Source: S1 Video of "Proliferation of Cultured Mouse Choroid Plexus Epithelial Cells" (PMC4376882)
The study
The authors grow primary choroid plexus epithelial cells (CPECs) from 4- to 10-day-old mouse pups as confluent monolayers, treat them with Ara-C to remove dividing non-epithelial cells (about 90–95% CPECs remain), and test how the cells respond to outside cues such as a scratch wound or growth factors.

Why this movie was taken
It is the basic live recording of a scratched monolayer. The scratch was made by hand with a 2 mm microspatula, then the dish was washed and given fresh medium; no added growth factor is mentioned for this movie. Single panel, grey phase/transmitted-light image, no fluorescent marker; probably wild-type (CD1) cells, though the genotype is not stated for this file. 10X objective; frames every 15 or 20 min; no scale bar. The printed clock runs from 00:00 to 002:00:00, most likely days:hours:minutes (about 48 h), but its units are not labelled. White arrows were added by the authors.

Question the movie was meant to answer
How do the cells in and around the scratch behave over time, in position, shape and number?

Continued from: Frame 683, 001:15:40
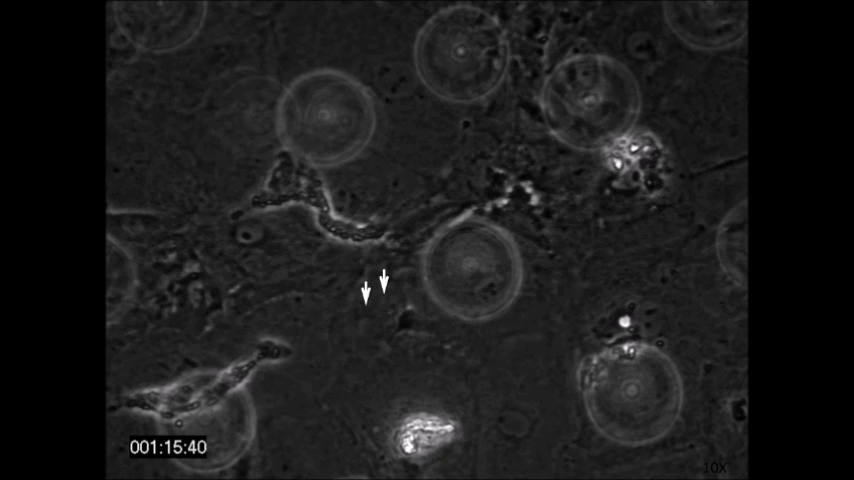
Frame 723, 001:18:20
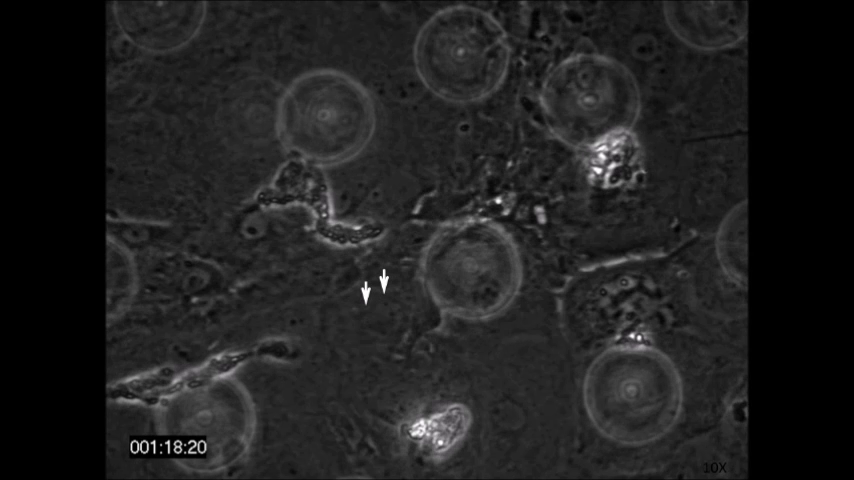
A flat cell on the lower side has probably begun pulling away from its neighbours, although its changed outline is visible only at 18:20. Long, bright edges appear on two sides between 18:00 and 18:20, around cytoplasm full of dark granules and vesicles that includes the dead cell's remains. Retraction with thickening of the border fits best; a large ruffle or early rounding for death or mitosis remains possible. The small bright fragment above the remains keeps its brightness until 17:20, then gives way to ring-like vesicles by 18:00. Lysis or uptake by this cell could explain that.

Across the gap, bright ruffles gather into a hook by 17:00 to 17:20, then fragment as a new streak appears beside them, so protrusion turns over rapidly without clear net advance. The striated body becomes rounder and vesicular, mostly after 17:00, while the lower-side debris strand straightens, probably under traction.

Beside the arrows, a few small dark dots in a faint, pale oval become traceable from about 16:20, perhaps nucleoli re-forming in one daughter nucleus. Its sibling and the cell borders are not resolved, so completed division remains likely rather than confirmed.

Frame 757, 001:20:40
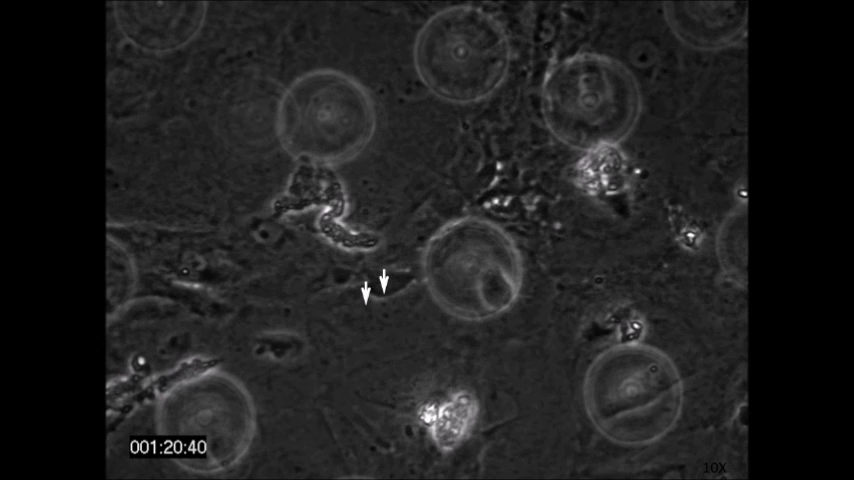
The granular cell on the lower side collapses, so death or complete detachment now fits better than the simple pulling away from neighbours I proposed. Its bright edges vanish between 18:20 and 18:40. Its dark granules and vesicles then draw together over about two hours into a small clump beside the bright vesicles, while a second clump condenses near the old border. No bare hole is evident, so neighbours may have filled in, or the structure may have been a large ruffle or debris lying on an intact layer.

The lower-side debris strand parts from the dark granular clump at its tip by 19:00. The clump stays nearly in place while the strand withdraws, as expected when tension is released. The striated body dims, mostly after 20:00.

Living cells still generate tension: a straight fold sharpens on the lower side, and a dark, bright-edged fold forms at the arrows by 20:40. That fold could be a ruffle or cell border; it does not confirm two daughters.

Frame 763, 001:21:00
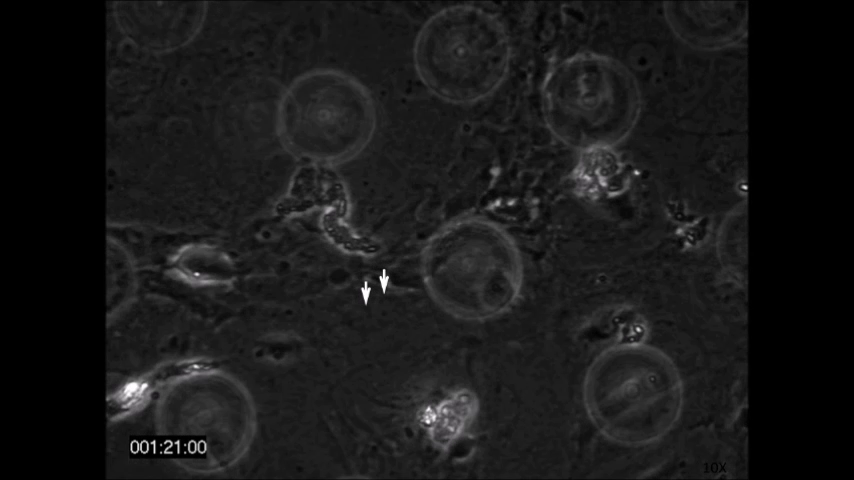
A cell in the repopulated wound abruptly thickens, probably by contracting. Between the arched clump and the lower-side debris strand, a flat cell whose nucleus and nucleolus are still visible at 20:40, above a single bright streak, becomes a lens with bright edges and a dark centre by 21:00. Thin lines run from its ends, perhaps retraction fibres or folds in neighbouring cells. The lens now hides the nucleus. Early rounding for mitosis is possible, but no condensed chromosomes are visible, and an earlier lens-shaped profile collapsed within one frame step, so a large ruffle over the cell remains a strong alternative.

Tension is redistributed elsewhere. The bright-edged fold at the arrows breaks into fine streaks, which favours a transient ruffle over a stable border between daughters. The straight lower-side fold also fades, more than the slight dimming would explain, so the cell there has probably relaxed. The lower-side debris strand thins along its free end and condenses into a very bright body behind, probably after an anchor gave way. No new division is confirmed.

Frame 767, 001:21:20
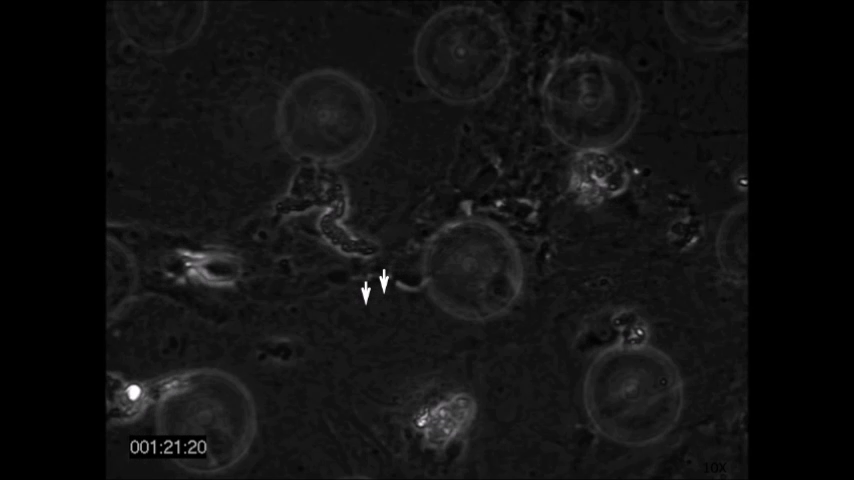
The thickened cell, or cell part, near the lower-side debris strand stays raised but changes shape within one 20-minute step, so contraction is still under way. Its single bright-edged lens pinches toward one end into stacked bright bands. The dark centre now lies on one side of the pinch, with a smaller, weakly bordered dark patch on the other. A buckling ruffle or uneven actomyosin contraction fits well. A cleavage furrow would also pinch a cell, but neither paired chromosome sets nor two matching daughters are visible, so division is only a possibility that the next frames must test. Because the structure persists, an instantly collapsing ruffle like the earlier one is less likely.

The debris strand draws its thin end back, and the irregular bright material behind it condenses into a compact, very bright sphere beside vesicles, consistent with continued recoil and rounding of a dying remnant. Beside the arrows, the fine streaks give way to a short, curved bright edge, probably another brief ruffle. The image dims, so fading elsewhere is not evidence of relaxation.

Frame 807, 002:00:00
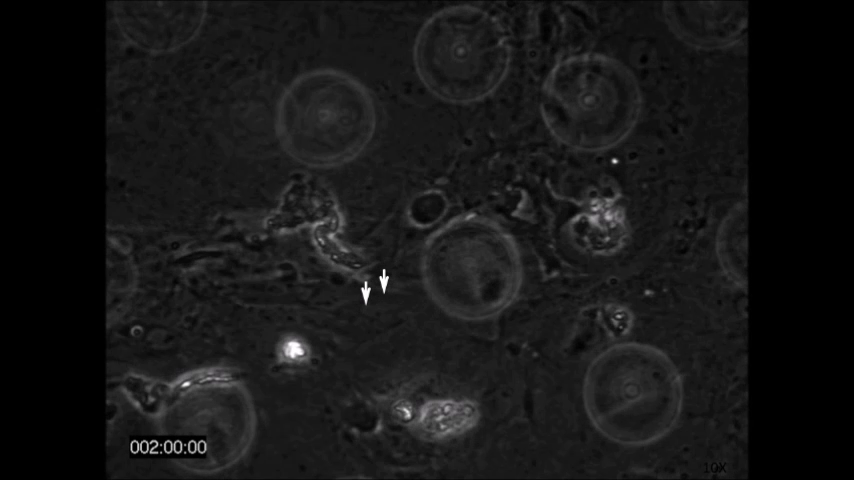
The thickened cell in the repopulated wound folds, or less likely divides, then flattens within about an hour. By 21:40 its pinched profile has become two dark, bright-edged compartments meeting at a narrow point, as cytokinesis would look. By 22:40 only a thin dark slit and parallel streaks remain. No chromosome bars, daughter nuclei or daughter outlines are resolved at any step, so a buckled ruffle fits at least as well.

Two other profiles round up. A very bright body appears between 22:20 and 22:40 beside the dark granular clump left at the debris strand's old tip, drifts slightly and becomes lobed by the end. A dying cell or settled debris fits best, but mitosis cannot be excluded. Near the upper debris, a dark-centred, bright-rimmed round profile appears after 23:20. It may be a rounding cell, but its fate lies beyond the movie.

Living cells still exert traction: an upper debris clump jumps gapward after 23:20, trailing a thin strand. The bright sphere by the lower strand shrinks and is gone at the end, consistent with lysis or detachment. After about 48 hours a thin, restless layer spans the wound, with one well-supported chromosome separation but no resolved pair of daughter cells.

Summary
Choroid plexus epithelial cells normally form a quiet, sealed sheet. After losing neighbours to the scratch, they repopulated the gap mainly by spreading and crawling. Thin lamellae extended from the upper margin by about 01:40 and from the lower by 03:00, and a scalloped front of pointed tips and concave bays was clear by 07:00. Cell bodies followed from about 05:00. A lower-side nucleus advanced about four nuclear widths by 15:40, fastest after 13:40, and an upper-side nucleus four to five widths by 23:20. A thin layer spanned most of the wound by about 13–16 h, and the last clear free edge vanished by 18:00. In other cells, Rac signalling is needed for lamellipodia and efficient wound closure (PMC3817791), and adhesion and actomyosin supply traction; none was measured here.

For the second day, the layer kept ruffling, folding and dragging debris. The upper-side nucleus even backed off by one to two widths and slid along the wound. Some scratched cells rounded, blebbed and broke up. One flat cell passed from an intact nucleus at 001:11:40 to separated chromosome sets at 001:12:20. Sealed junctions and restored barrier function cannot be judged. The concentric rings stay fixed for 48 h, so they are an optical effect, and they hide some cells.

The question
The movie answers it partly. Position and shape are clear: edge cells flatten, extend lamellae and move their nuclei inward, turning bare substrate at 00:00 into advancing fronts at 07:00 and a nearly continuous, textured layer by 001:03:20. That layer persists to 002:00:00.

Number is less certain. One division is well supported beside the authors' arrows: nucleoli, then one dark patch, then two sets about one nuclear width apart, seen from 001:12:20 to 001:13:20. The movie's title card also names division. I saw no furrow or pair of daughter outlines. Other rounded or pinched profiles are ambiguous, and some cells apparently died. Closure came mostly before this division, so migration and spreading seem to lead. The authors' cell-cycle reporter movie of a similar scratch agrees: over about 24 h nearly all of several hundred nuclei show the G1 reporter and only one or two the S/G2/M reporter. Without lineage markers, a non-epithelial contribution cannot be excluded.

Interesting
1. Debris and nuclei may report local traction. Clumps and strands bent, coiled, moved gapward or reversed for two days (compare the arched clump at 001:03:20 and 001:15:40), and a nucleus beside that clump reversed direction after about 001:02:20. Neighbouring cells may pull in different directions long after the gap is covered. The motion is certain and the cause moderately so; traction-force microscopy with myosin inhibition would test it.

2. Division may occur without strong rounding. Cells dividing in a tissue usually become spherical (PMC7063569), yet the arrowed cell stayed rather flat at 001:12:20, so phase brightness could undercount mitoses. Confidence is moderate, from one event. Live histone and membrane reporters, with later staining for an epithelial marker such as transthyretin, would show daughters and identity.

3. A damaged cell lingers. The larger rounded cell remained bright, blebbed repeatedly from about 16:20 and collapsed from about 001:10:40; a fragment it shed stayed bright until 001:17:20. Death may be slow, or its remains poorly cleared by neighbours. Death is likely; its type is unknown. Annexin V, a caspase-3 reporter and a membrane-impermeant dye would distinguish apoptosis from lysis, and a pH-sensitive label would reveal engulfment.

